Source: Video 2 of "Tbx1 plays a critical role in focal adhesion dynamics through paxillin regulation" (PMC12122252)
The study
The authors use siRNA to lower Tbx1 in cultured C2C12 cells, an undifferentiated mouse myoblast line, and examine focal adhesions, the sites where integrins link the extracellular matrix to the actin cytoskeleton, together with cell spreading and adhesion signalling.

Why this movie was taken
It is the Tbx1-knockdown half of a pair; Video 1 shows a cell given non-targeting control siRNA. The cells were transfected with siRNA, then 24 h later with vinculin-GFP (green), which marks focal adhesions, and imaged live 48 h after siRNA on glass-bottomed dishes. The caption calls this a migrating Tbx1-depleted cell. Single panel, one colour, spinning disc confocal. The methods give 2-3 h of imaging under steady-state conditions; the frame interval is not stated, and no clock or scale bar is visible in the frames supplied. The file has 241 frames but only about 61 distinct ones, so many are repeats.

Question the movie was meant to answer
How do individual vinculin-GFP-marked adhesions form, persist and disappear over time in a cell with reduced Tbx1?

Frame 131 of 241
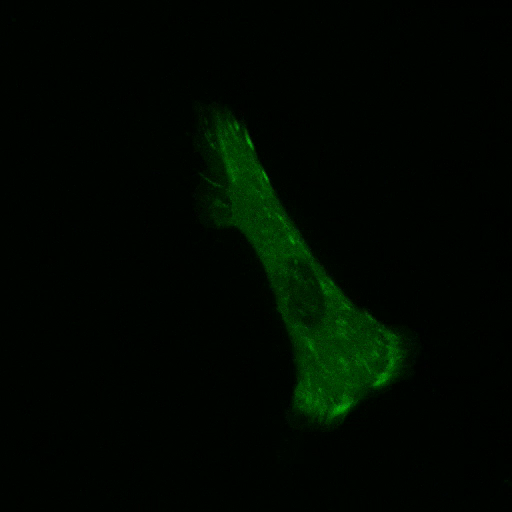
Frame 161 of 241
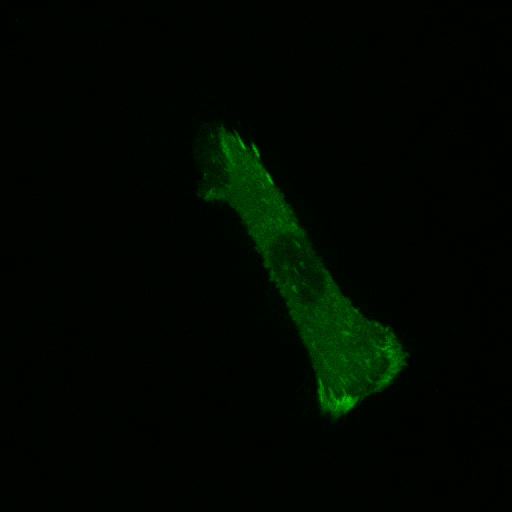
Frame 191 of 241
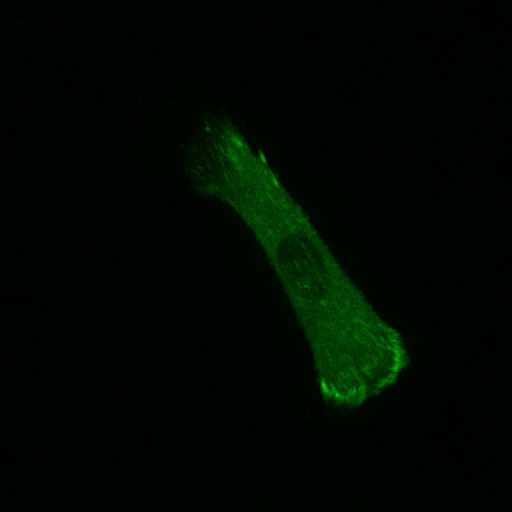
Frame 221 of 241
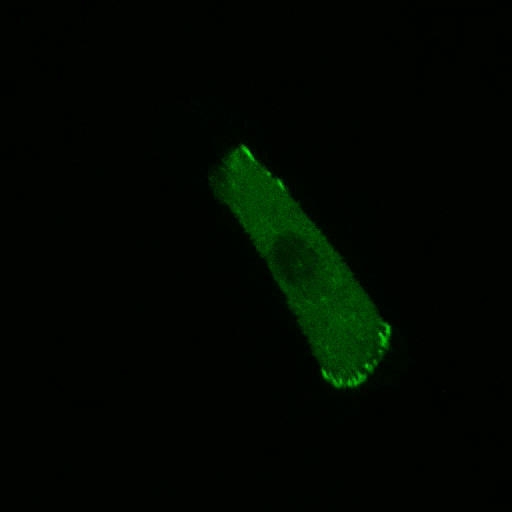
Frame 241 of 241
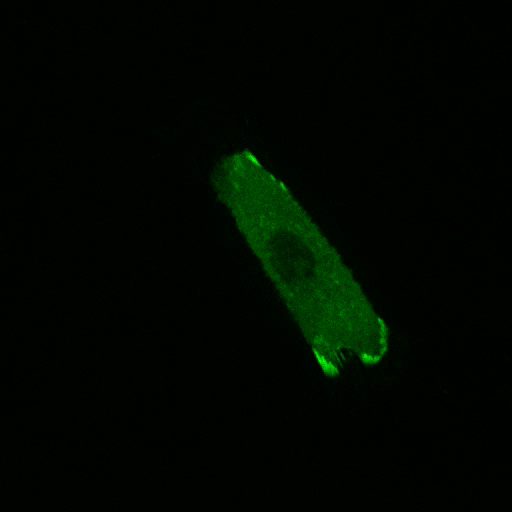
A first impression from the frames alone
A vinculin-rich stretch of the edge gives way in one recorded step, leaving slits between strands. Seen: at frame 234 most of the broad margin, including the part between the corners, carries bright oblique vinculin spikes. One step later part of that stretch is a deep notch crossed by fine parallel strands and dark slits, while both corners stay bright. The lost segment was vinculin-positive just beforehand, so the earlier idea that weak middle attachments failed is too simple. Established: vinculin reinforces the talin-actin link, but adhesion strength also depends on integrin-matrix bonds. Inference: the failure may lie below vinculin (integrin-matrix bond or matrix), above it (actin bundle or cortex), or be a rapid signalled disassembly. The slits may be holes opening between tethered fibres, not simple withdrawal of the edge.

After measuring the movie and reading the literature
Vinculin-rich cell edge collapses into a notch
In the last image of one contracting Tbx1-depleted muscle-precursor cell, a margin still rich in the adhesion protein vinculin has pulled back into a deep notch, which looks like ordinary cell retraction; why it let go, and whether Tbx1 matters, cannot be told from this movie.

The tests that would explain this event cannot be run on this material: no integrin, actin or membrane label, z-stack, force map, finer time step or second knockdown cell. What follows is one event in one cell.

A contracting cell must let go of the dish. This Tbx1-depleted myoblast loses a quarter of its area while total vinculin-GFP stays nearly constant after the first image, so signal concentrates and does not bleach. Only 25 distinct images exist; Fig. 1B suggests six minutes between them (inference).

In the last image, the broad margin has become a notch 26-27 px deep, against about 3 px one image earlier, whatever threshold is used. Drift, saturation and loss of focus do not explain it. The first reader was right that the lost stretch carried vinculin: its excess had risen from 56 to 281, dipped to 235, then fell to 8.

Several details need correcting. The strands are two or three short fibres on the left wall and do not bridge the notch. The left corner is not a fixed anchor; it slid about 15 px. I first read the left corner's brightening as vinculin swept sideways, but its gain exceeds the middle's loss and had begun one step earlier, so that is not shown.

The best-supported account is ordinary retraction with short retraction fibres. The same cell lost vinculin-rich edge in 4 of 24 large loss patches, all late; 20 of 24 fell below that cutoff. Local vinculin did not consistently predict where the edge withdrew. So vinculin neither guaranteed a hold nor marked the place of failure.

Where the link broke is unknown. No clear vinculin footprint remains, which leans toward a break below vinculin, but vinculin also leaves adhesions when tension falls, and minutes were probably available. Disassembly would have had to be far faster than the plotted rates, yet it is not excluded.

Nothing can be said about Tbx1. The single control cell gave only three genuine large losses, none vinculin-rich.

All six figures, the text through most of Methods and searched passages of the review history show no such collapse. The nearest paper opened reports edge collapse with strong peripheral adhesions after Nudel depletion or FAK mutants. What remains new is a single before-and-after view of one vinculin-positive stretch. Its main use is as a warning: bright vinculin in one image does not guarantee attachment in the next.

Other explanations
1. Rapid signalled disassembly during the interval, about 13%. Vinculin had not faded clearly before, though it dipped from 281 to 235. If the step is 6 min, 235 to 8 implies about 0.56 per min, some 40 times the knockdown mean of about 0.0135 per min read from Fig. 1A. Vinculin that moved away with the edge also counts as loss, so this does not exclude disassembly.

2. Break above vinculin (actin bundle or cortex), about 5%. Would leave vinculin on the dish; none is clear. But wild-type vinculin leaves adhesions when tension falls, essentially all within 20 min of ROCK inhibition (PMC3580286), so absence is not decisive.

3. Edge lifted out of focus, about 4%. Notch interior is only 1.3-2.8 grey levels brighter than outside on the left at matched distances up to 16 px, and its walls are sharp. No z-stack, so not excluded.

4. Holes opening between tethered fibres behind an edge, about 2%. The intermediate state was not recorded.

5. Drift, splice, saturation or display artefact, about 1%. Checks argue against.

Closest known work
Nearest paper opened: PMC2684528 (passages). Nudel-depleted cells, and cells expressing FAK mutants, show edge shrinkage or collapse with strong peripheral focal adhesions. Same: edges collapse while peripheral adhesions are prominent, and paxillin is involved. Differs: other cells and proteins. Left as new: only that one vinculin-positive stretch is followed from just before to just after its loss, once, in a Tbx1-depleted cell.

Others:
- PMC3580286 (passages opened): vinculin localisation needs tension and is released when it falls. Drug-induced, no local edge failure.
- PMC7842913 (passages opened): contractility with stabilised adhesions blocks rear detachment and fragments cells. Outcome is failed detachment, unlike here.
- PMC8007706 (search listing only): inward-sliding adhesions with mutant beta3 integrin; resembles the left corner only.
- PMC5674152 and PMC11473597 (search listings only): retraction fibres behind migrating cells; resembles the strands.
- PMC8616115 (opened): no matching passage.

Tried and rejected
- Edge profile in a check ran through the dark nucleus and gave false jumps; redone in a check.
- Depth-of-loss values in checks are contaminated by interior dim regions. Example: the 1869 px control 'loss' (images 12 to 13) lies inside the cell. A signal-drop filter was added; it removed 10 of 34 knockdown and 19 of 22 control patches.
- Sideways transfer of vinculin into the left corner: the gain exceeds the loss and began earlier. Withdrawn.
- Vinculin as predictor of retraction: no stable relation.
- Vinculin footprint in the notch: r 0.14-0.18, not convincing.
- Knockdown against control: one cell each and 3 genuine control patches; no comparison possible.
- Fig. 1B could not be matched by pixels, only by eye.
- Ten searches found no paper on this exact event.

